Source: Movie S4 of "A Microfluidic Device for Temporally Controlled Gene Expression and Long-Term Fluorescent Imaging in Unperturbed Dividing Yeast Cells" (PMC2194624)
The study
The authors built a flow cell that holds budding yeast (Saccharomyces cerevisiae) flat between a PDMS-coated coverslip and a dialysis membrane, so that the medium can be switched during imaging to turn chosen genes on and off.

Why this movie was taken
It tests control of the cell cycle at mitosis. The cdc20 mutant cells carry CDC20, a gene needed for anaphase, under the GALL promoter (on in galactose, off in glucose). They were kept briefly in glucose medium beforehand to arrest them in metaphase, then given 10 min galactose pulses separated by 100 min of glucose. Phase contrast (grey) is overlaid with fluorescence: TUB1-GFP (tubulin, spindle; apparently green) and CDC10-YFP (bud neck; apparently yellow). Single panel, one frame every 3 min, printed clock 3 to 546 min, 32°C. The bottom bar is a timeline; its orange blocks appear to mark the pulses. White scale bar, length not given.

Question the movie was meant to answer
How do spindles, bud necks and cell number change over time, and how do these changes relate to the pulses and compare between cells?

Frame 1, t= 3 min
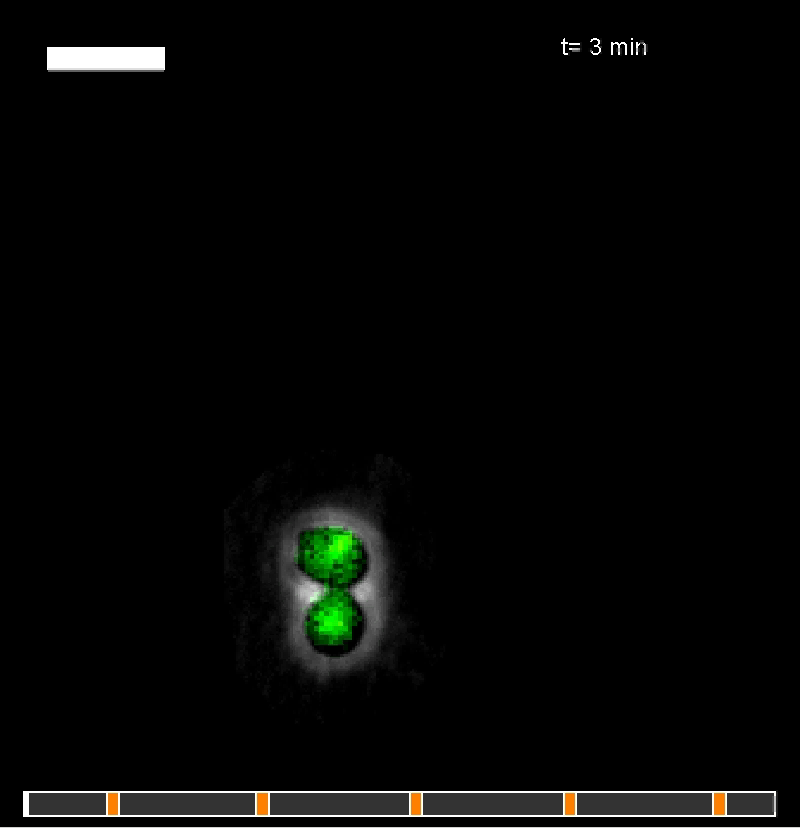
The system is two budding yeast bodies of nearly equal size, still attached at a narrow junction. Septins, including Cdc10, normally form a collar at the neck of a budded cell, which scaffolds cytokinesis and is taken apart and rebuilt at a new site each cycle. In mitosis, tubulin builds a short bipolar spindle inside the nucleus. Anaphase begins when Cdc20 activates the APC/C, which marks securin for destruction. Separase is then freed to cut cohesin, and the spindle elongates through the neck. Without Cdc20, sister chromatids stay joined, but growth continues. The experiment asks whether each brief galactose pulse makes enough Cdc20 for one round of division, so that the external medium sets the cell's clock. The timeline puts the first pulse about an hour away.

The cells were meant to be held in metaphase, but this pair doesn't look it. Cdc10-YFP forms no collar at the junction, and Tub1-GFP is spread through both bodies with one broad brighter patch in each, not a single short bar or a spindle crossing the junction. Two post-mitotic cells that have not yet separated fit better than one large-budded arrested cell, although one frame cannot settle it. If so, both should be able to bud in glucose, since those steps don't need Cdc20, and stop at their next metaphase.

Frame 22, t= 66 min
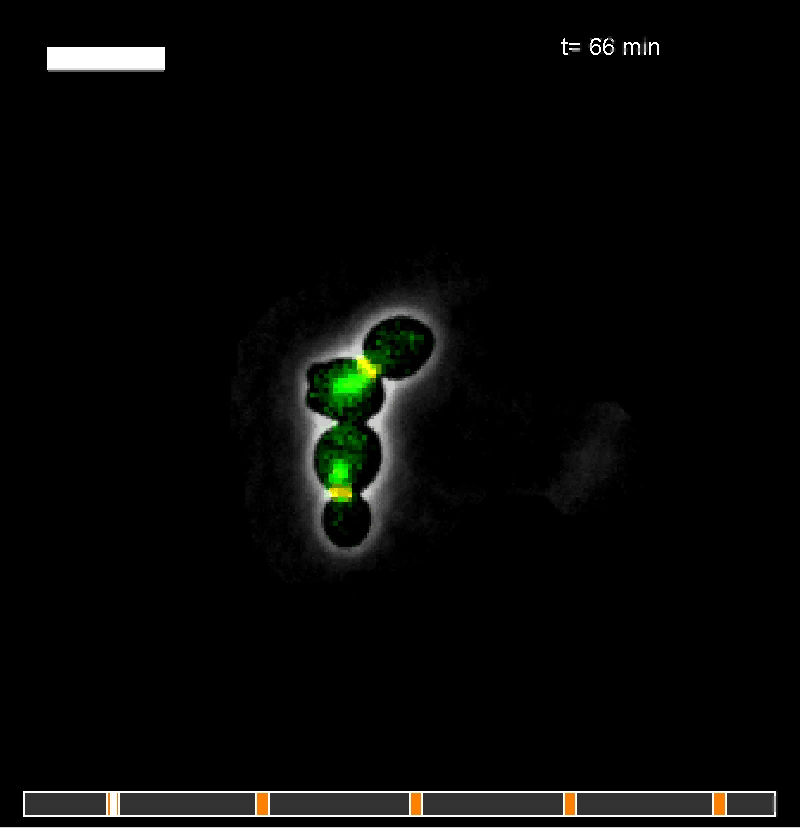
Both cells of the original pair have started a new cycle in glucose, since budding, septin assembly and spindle formation don't need Cdc20. Each builds its own Cdc10 collar while their shared junction never has one, which supports two post-mitotic cells still attached. They probably passed anaphase on Cdc20 made before the shutoff.

Septins mark the upper cell's bud site by 12 min, before a bud shows, and its bud is out by about 21 min. The lower cell places Cdc10 by 24 min and has a small bud by about 30 to 33 min. The upper cell is probably the mother, as it is slightly larger and daughters usually need longer in G1.

Tub1-GFP has gathered into a bright focus near each neck, consistent with a short pre-anaphase spindle, and none crosses into a bud. The first pulse is now under way, finding two budded cells, the lower with the smaller bud.

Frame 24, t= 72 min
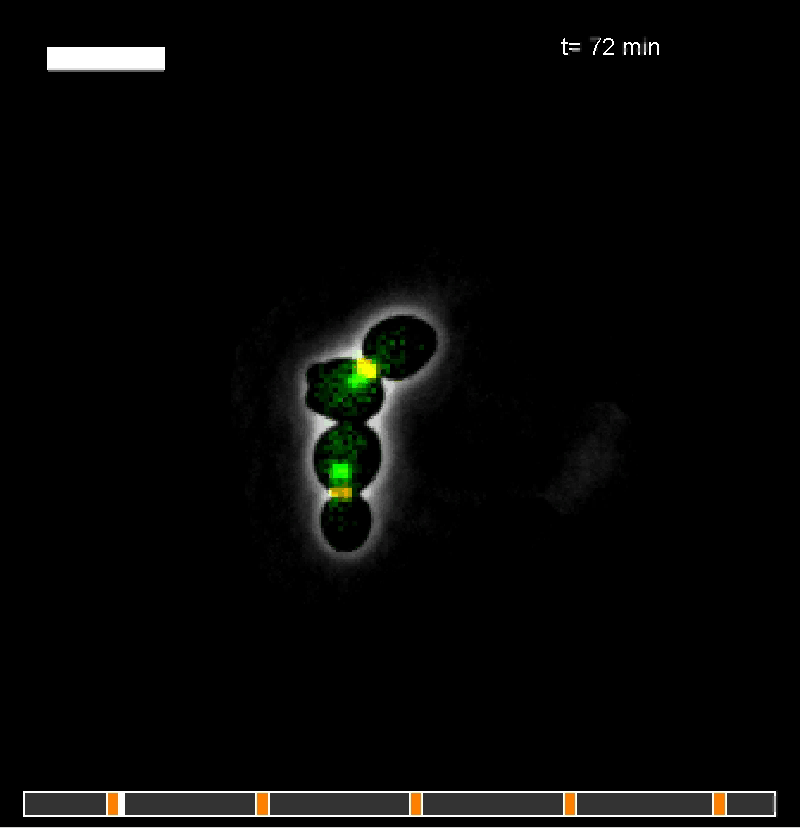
Both cells are still in metaphase-like arrest as the first galactose pulse ends, with short spindles on the mother side of their necks and no sign of anaphase. This doesn't mean the pulse failed: GALL transcription, translation and build-up of Cdc20 all take time, so the cells are probably in that lag, and Cdc20 made from the pulse's mRNA can act after glucose returns.

In the upper cell, the Tub1-GFP focus is now smaller and lies right against the Cdc10 collar, whereas at 66 min it was broad and further inside the mother. Astral microtubules and motors such as dynein normally pull the nucleus to the neck, and that could explain the shift, though the cells were out of focus at 69 min, so part of the sharpening may be focal. The lower cell's spindle keeps its place just behind its neck. Both collars persist, as expected before cytokinesis, and the buds are slightly larger, consistent with growth continuing during the arrest.

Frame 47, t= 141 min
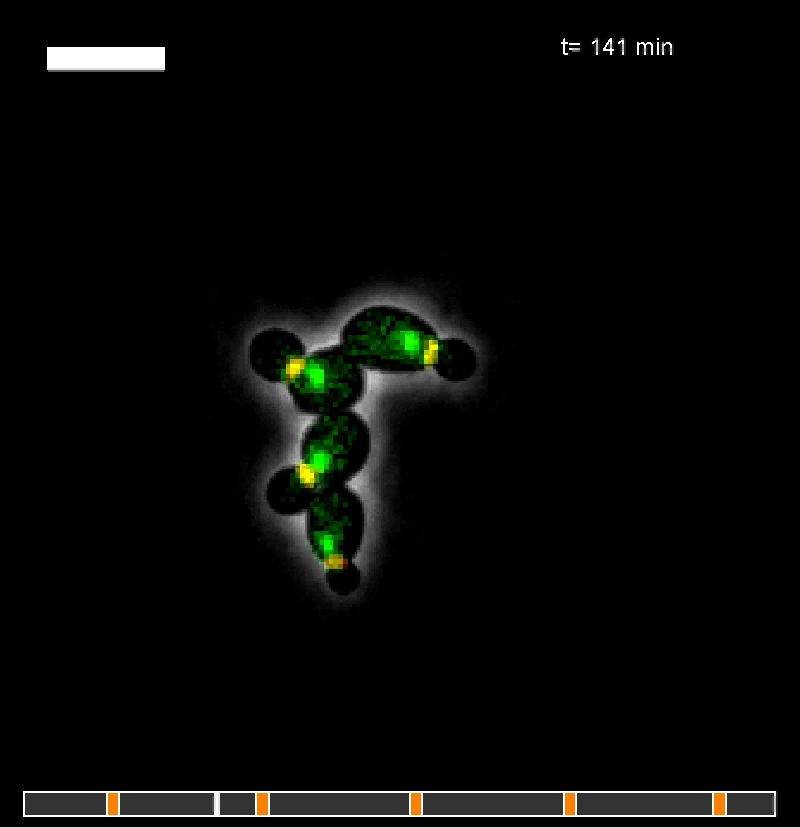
The first pulse has released both cells from metaphase, and each has divided once, giving four cells that have all rebudded in glucose. This supports the lag suggested at 72 min: the pulse probably made enough Cdc20 to activate the APC/C after galactose was gone.

By 78 min Tub1-GFP lies on both sides of the upper neck, and at 84 min it spans it, consistent with an elongating anaphase spindle, though some of these frames are out of focus. The upper Cdc10 collar is gone by 84 min and the lower one by 90, so the lower cell is about 6 min later. By 96 min all four bodies have diffuse tubulin and no collars, as expected after spindle breakdown and mitotic exit.

Both mothers place new Cdc10 by about 99 to 102 min, but their daughters only by about 117 to 120. All have buds by 129 min, the lower daughter's being the smallest. The lower daughter is smaller than its mother, which fits size-limited G1, but the upper daughter is as large as its mother and waits just as long. In other work, daughters inherit factors that delay the start of the cycle even at equal size (PMC2756959), which could explain it. Each cell now holds a compact spindle behind its neck. With the next pulse about half an hour away, they are probably approaching or in metaphase arrest again.

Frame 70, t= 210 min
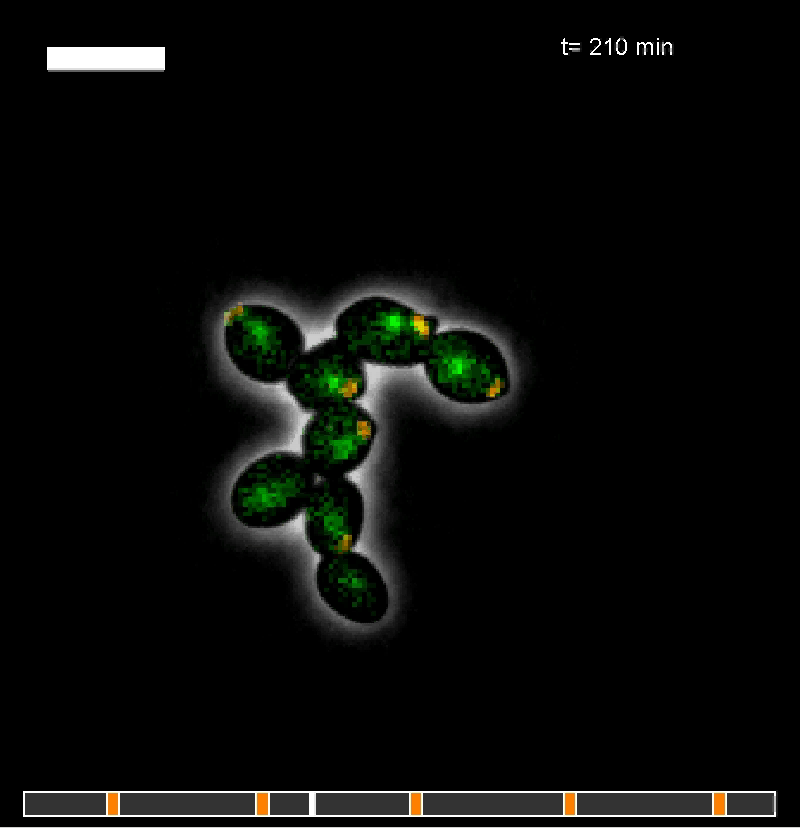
The second pulse has again released the whole colony, and four budded cells have become eight nearly in step. During the arrest the buds enlarge and three spindles stay at or behind their necks. The upper-left cell's spindle instead passes through its neck, lying at the neck at 165 min and wholly in the bud by 168, leaving the mother without one. The pulse starts only at about 170 min, so this is movement of a whole spindle during arrest, not anaphase. In other Cdc20-depleted cells, spindles likewise translocate across the neck repeatedly (PMC5365125).

By about 177 to 186 min the upper-right and lower-left spindles also lie mostly on the bud side. At 192 min the upper-right cell has Tub1-GFP spanning the neck and in both bodies, consistent with anaphase, and its collar is already gone. The other collars disappear by about 198 min, and all eight bodies then show diffuse tubulin, implying mitotic exit about 13 to 20 min after the pulse ended.

By 210 min Cdc10 marks new bud sites in all four mothers and both upper daughters; the two lower daughters lag. The upper daughters place septins about 15 min after losing their collars, roughly half the wait of first-round daughters. Long growth as arrested buds may help, but the lagging lower-left daughter is equally large, so size alone doesn't explain the order.

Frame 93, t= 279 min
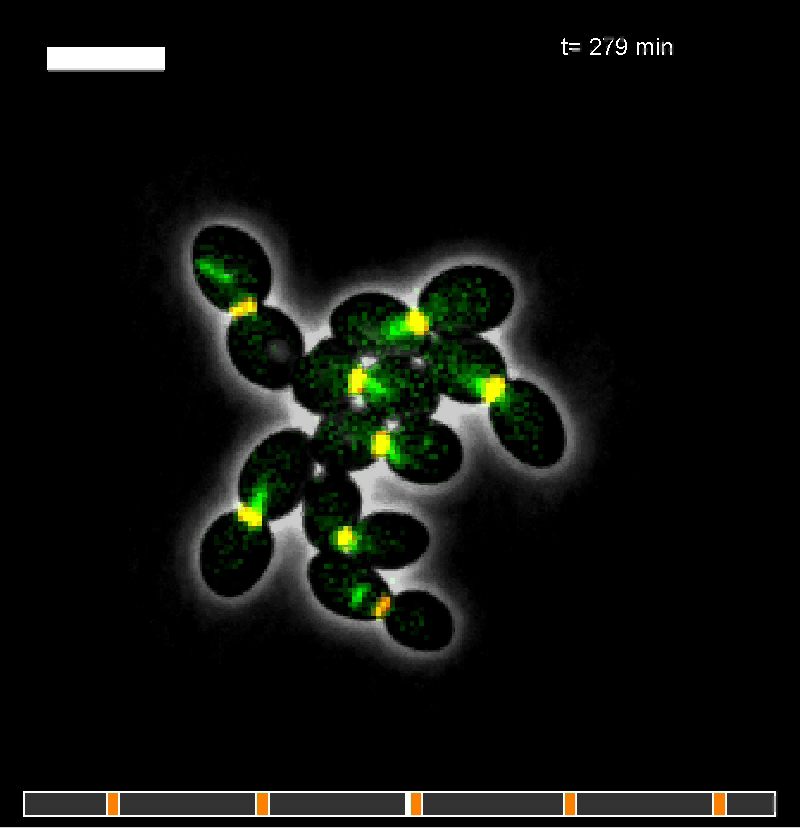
Without new Cdc20, all eight cells have completed another budding phase and then stopped before anaphase. The two lagging daughters catch up unequally: the lower-left one places Cdc10 by 216 min and now has a full-sized bud, while the bottom one follows by about 228 min and still has a smaller bud and fainter collar. Elsewhere the collars brighten as buds grow, probably by adding septin, and none splits or disappears. Growth therefore continues while division waits.

Tub1-GFP foci become short bars by about 255 min, consistent with assembled metaphase spindles. In the upper-left cell, the spindle sits on the neck at 264 min, emerges on the bud side at 267 and by 273 lies wholly inside the bud, leaving the mother without one. Two central cells also now hold their spindles on the bud side. Because this happens before the third pulse, just starting, it strengthens the earlier reading of spindle slippage, probably dynein-driven, over anaphase, which would leave spindle poles in both bodies.

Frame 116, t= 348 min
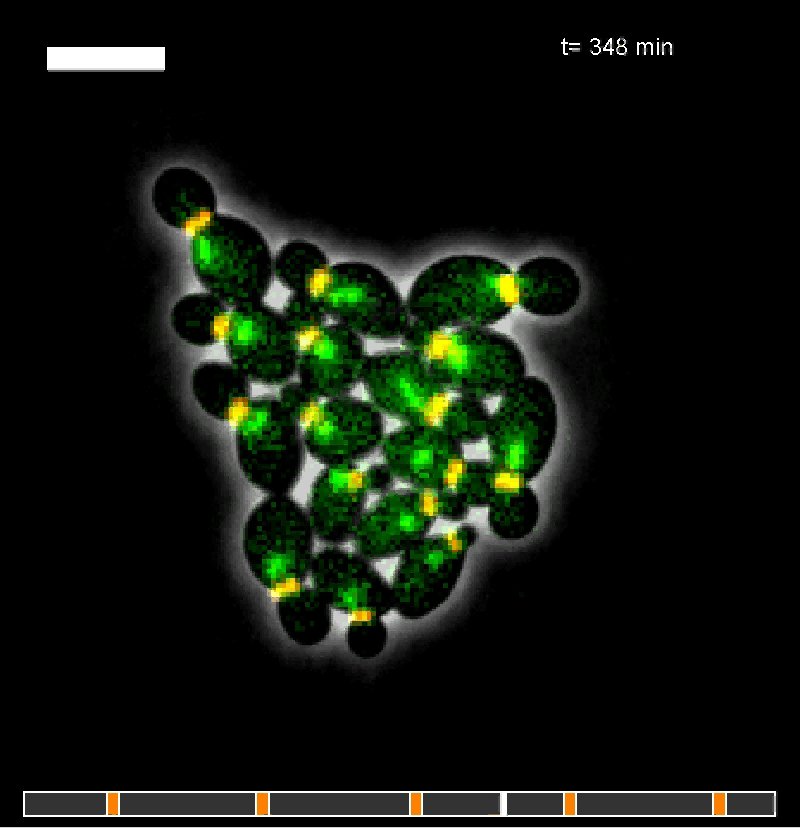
The third pulse has released all eight cells, giving sixteen that have each rebudded in glucose. More spindles had moved to the bud side by about 291 min. Most collars and spindles are then lost between 300 and 303 min; a lower central pair and the bottom pair keep theirs one frame longer, and none is left by 306. Anaphase and mitotic exit therefore fall within about 17 min of the pulse's end.

The upper-left cell shows that a spindle displaced into the bud can still serve both cells. It moves back against the neck from the bud side by 291 min, becomes a faint line stretching from the neck across the bud by 297, and by 303 both bodies contain Tub1-GFP and the collar is gone. Anaphase probably began inside the bud and delivered one pole back to the mother. In other yeast work, mitotic exit is allowed once a pole carrying the exit network enters the bud (PMC4887205), so a spindle in the bud should meet that condition.

Twelve cells, mothers and daughters alike, place Cdc10 between 309 and about 318 min. The two late pairs follow, mothers by about 321 min and daughters at about 327 and 336. Those daughters came from the two smallest buds at release, fitting size-limited G1; the bottom one still has only a tiny bud. Foci all lie on the mother side, probably assembling spindles, with the next pulse about 45 min away.

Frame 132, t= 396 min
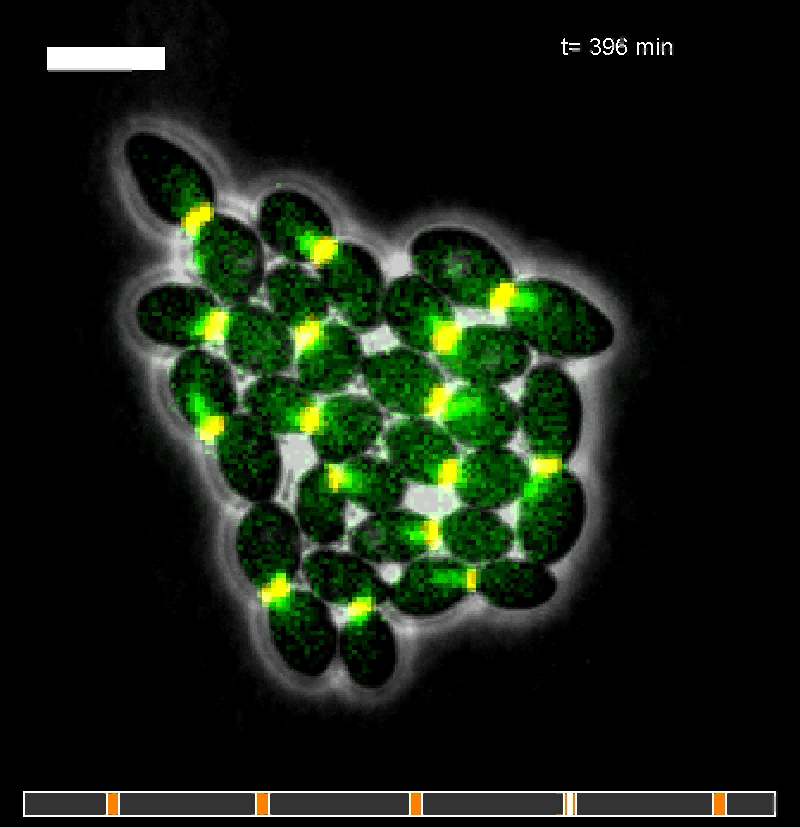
The sixteen budded cells have stopped before anaphase for a fourth time, with division blocked while growth continues. Nearly all of that growth goes into the buds, which approach mother size while the mothers change little, as expected when secretion is directed past the neck. The septins hold: every Cdc10 collar persists and most brighten. The bottom daughter's bud, tiny at 348 min, has nearly caught up, though its collar remains thinner.

Short Tub1-GFP bars lie in the mothers around 357 to 372 min, probably metaphase spindles. They then begin to shuttle through the necks in both directions. The upper-left spindle is on the bud side at 375 min, back in the mother from 378 to 387, and in the bud again by 393. The upper-right one is in the mother at 381 min, the bud at 384, the mother at 387 and the bud from 390. Each transit takes no more than a few minutes and leaves the other side without a bar, so this is a whole spindle being pulled to and fro, probably by astral microtubules and dynein, and not anaphase. Repeated transits of this kind are known in other Cdc20-depleted cells (PMC5365125). By 396 min at least six cells hold their signal on the bud side. The fourth pulse has only just begun, too recently to explain movements seen since 375.

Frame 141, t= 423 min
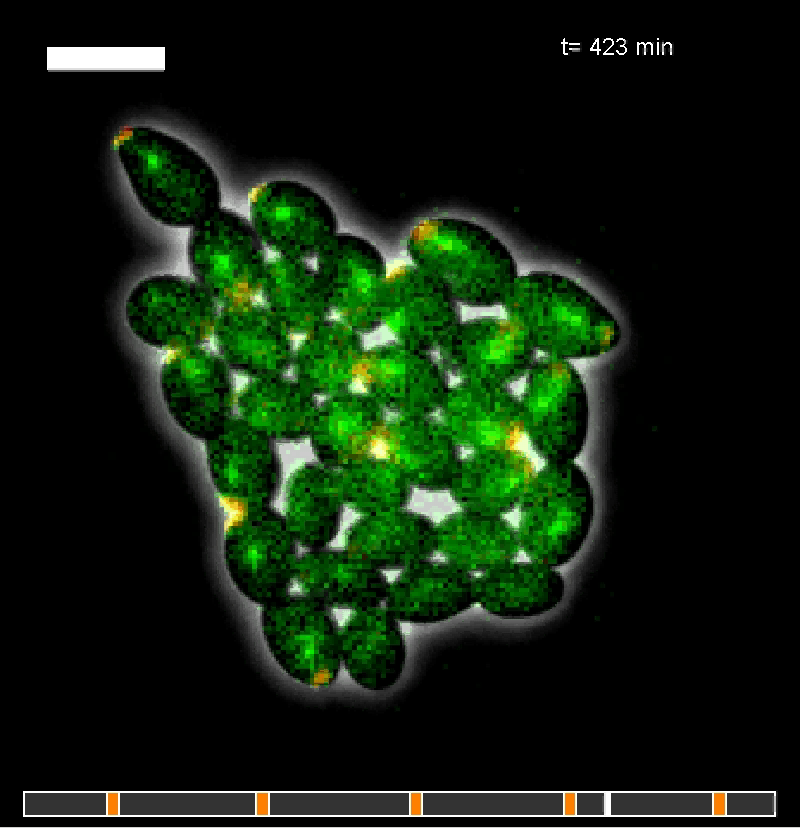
The fourth pulse has released all sixteen cells, and the resulting thirty-two bodies are starting their next cycle in glucose. The upper-left cell changes first: from 399 min its Tub1-GFP is a thin line running from the neck to near the bud tip, with a second spot in the mother, consistent with anaphase on newly made Cdc20 beginning from a spindle that had moved into the bud. Streaks lengthen in the second upper-left, upper-right and right-edge buds by about 405 min. By 408 the upper-right pair, whose bar had shuttled to the bud, has signal in both bodies, suggesting that each received a pole. By 411 min most spindle signal has dispersed and many collars are fading, implying mitotic exit and septin disassembly. Only two pairs on the left keep strong collars at 417 min, and these are gone by 423 min.

By 423 min many cells have placed new Cdc10, before any clear bud. In several outer cells it lies at the pole opposite the old neck, resembling bipolar budding, known from diploids and some laboratory haploids. Several lower pairs that lost their collars late still show diffuse tubulin and no clear site, so their later exit probably carries into G1.

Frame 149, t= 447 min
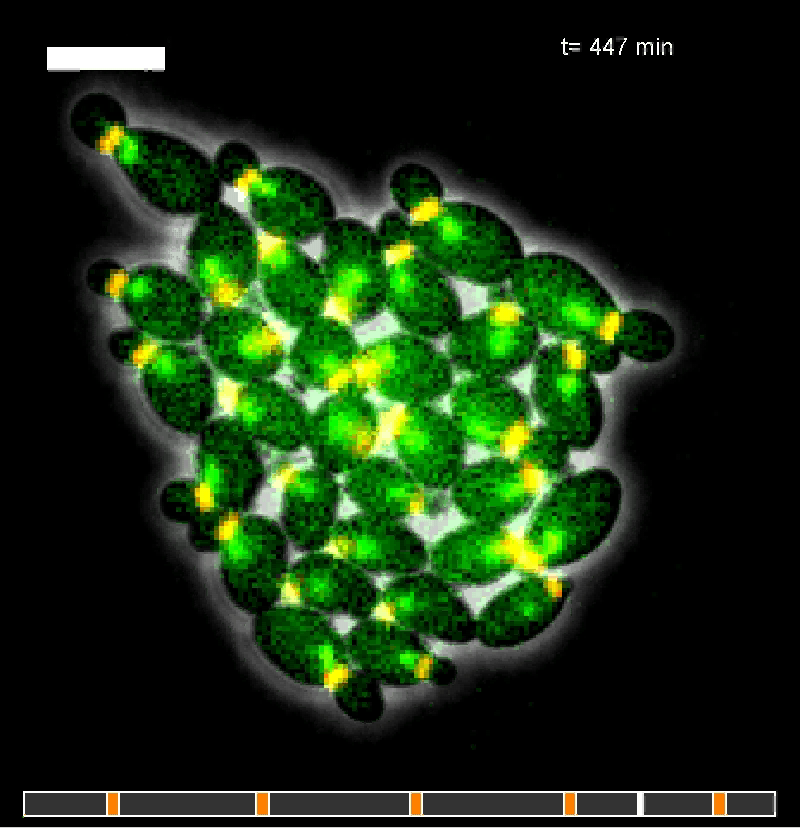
The colony has gone through the Cdc20-independent part of its cycle again: nearly all thirty-two cells now have a Cdc10 collar, and many visibly have a bud. Early cells had Cdc10 patches at 423 min and the first buds appear around 432 to 435 min, so septins mark the site before growth pushes through it. The patches then sharpen into bright bands across the necks, probably as more septin joins. The late lower cells lack sites at 426 min but have most of them by 435 min. They are about 10 min behind and their buds remain smaller, supporting the idea that late mitotic exit carries into G1.

Tub1-GFP has gathered into foci behind the collars, on the mother side, probably duplicated poles or short spindles. On the left edge, two touching cells bud side by side at their junction. They were mother and daughter in the third round, budded at their far ends in the fourth, and now use the ends that face each other. Budding from alternate ends in this way is a bipolar pattern, in line with the outer cells at 423 min. With the next pulse roughly 50 min away, another metaphase arrest should follow.

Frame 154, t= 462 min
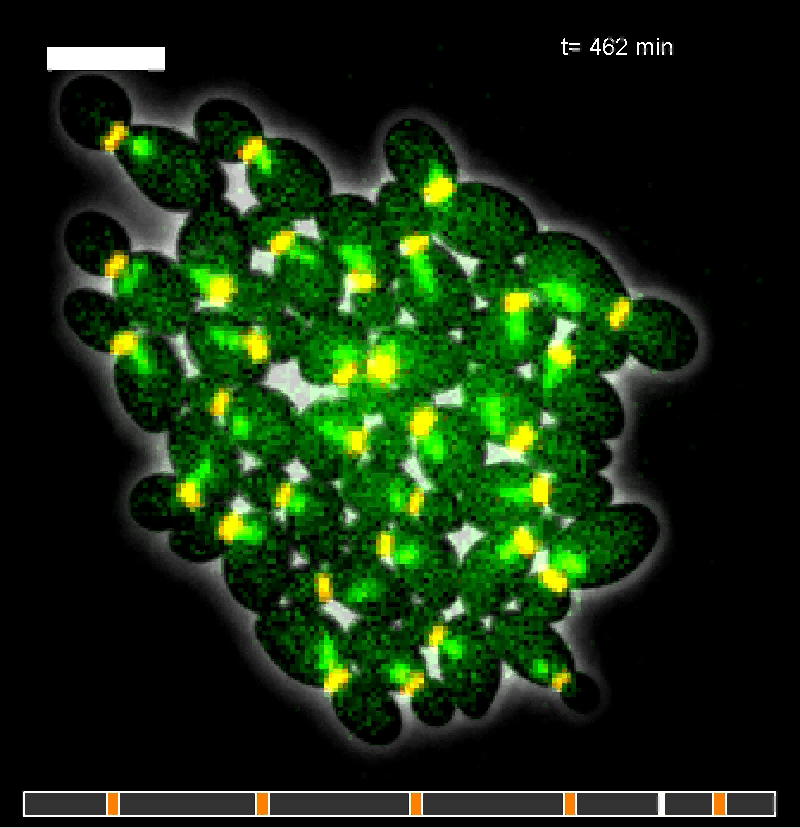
Without fresh Cdc20, all the roughly thirty-two cells keep growing and build mitotic spindles, and none shows anaphase. Growth still goes mainly into the buds: those along the left edge swell from small knobs to near half mother size while the mothers barely change, and the crowded buds push neighbours apart. Every Cdc10 collar that can be followed persists, and many tighten into crisp bands. The slowest cell, at the lower right, has Cdc10 but no bud at 447 min, a first knob at 450 and still a thin collar, so the spread in timing from mitotic exit persists.

Many Tub1-GFP foci lengthen into short bars from about 456 min, consistent with bipolar spindles. They are mobile: in the upper-left cell a bar lies crosswise, deep in the mother, at 456 min, points toward the neck at 459 and is compact near it at 462. Astral microtubules probably drive this search and alignment. The top cell's spindle goes further: it is on the mother side at 456 min, at the neck by 459 and on the bud side by 462, leaving the mother without a bar. This is early slippage, with the next pulse still about 40 min away.

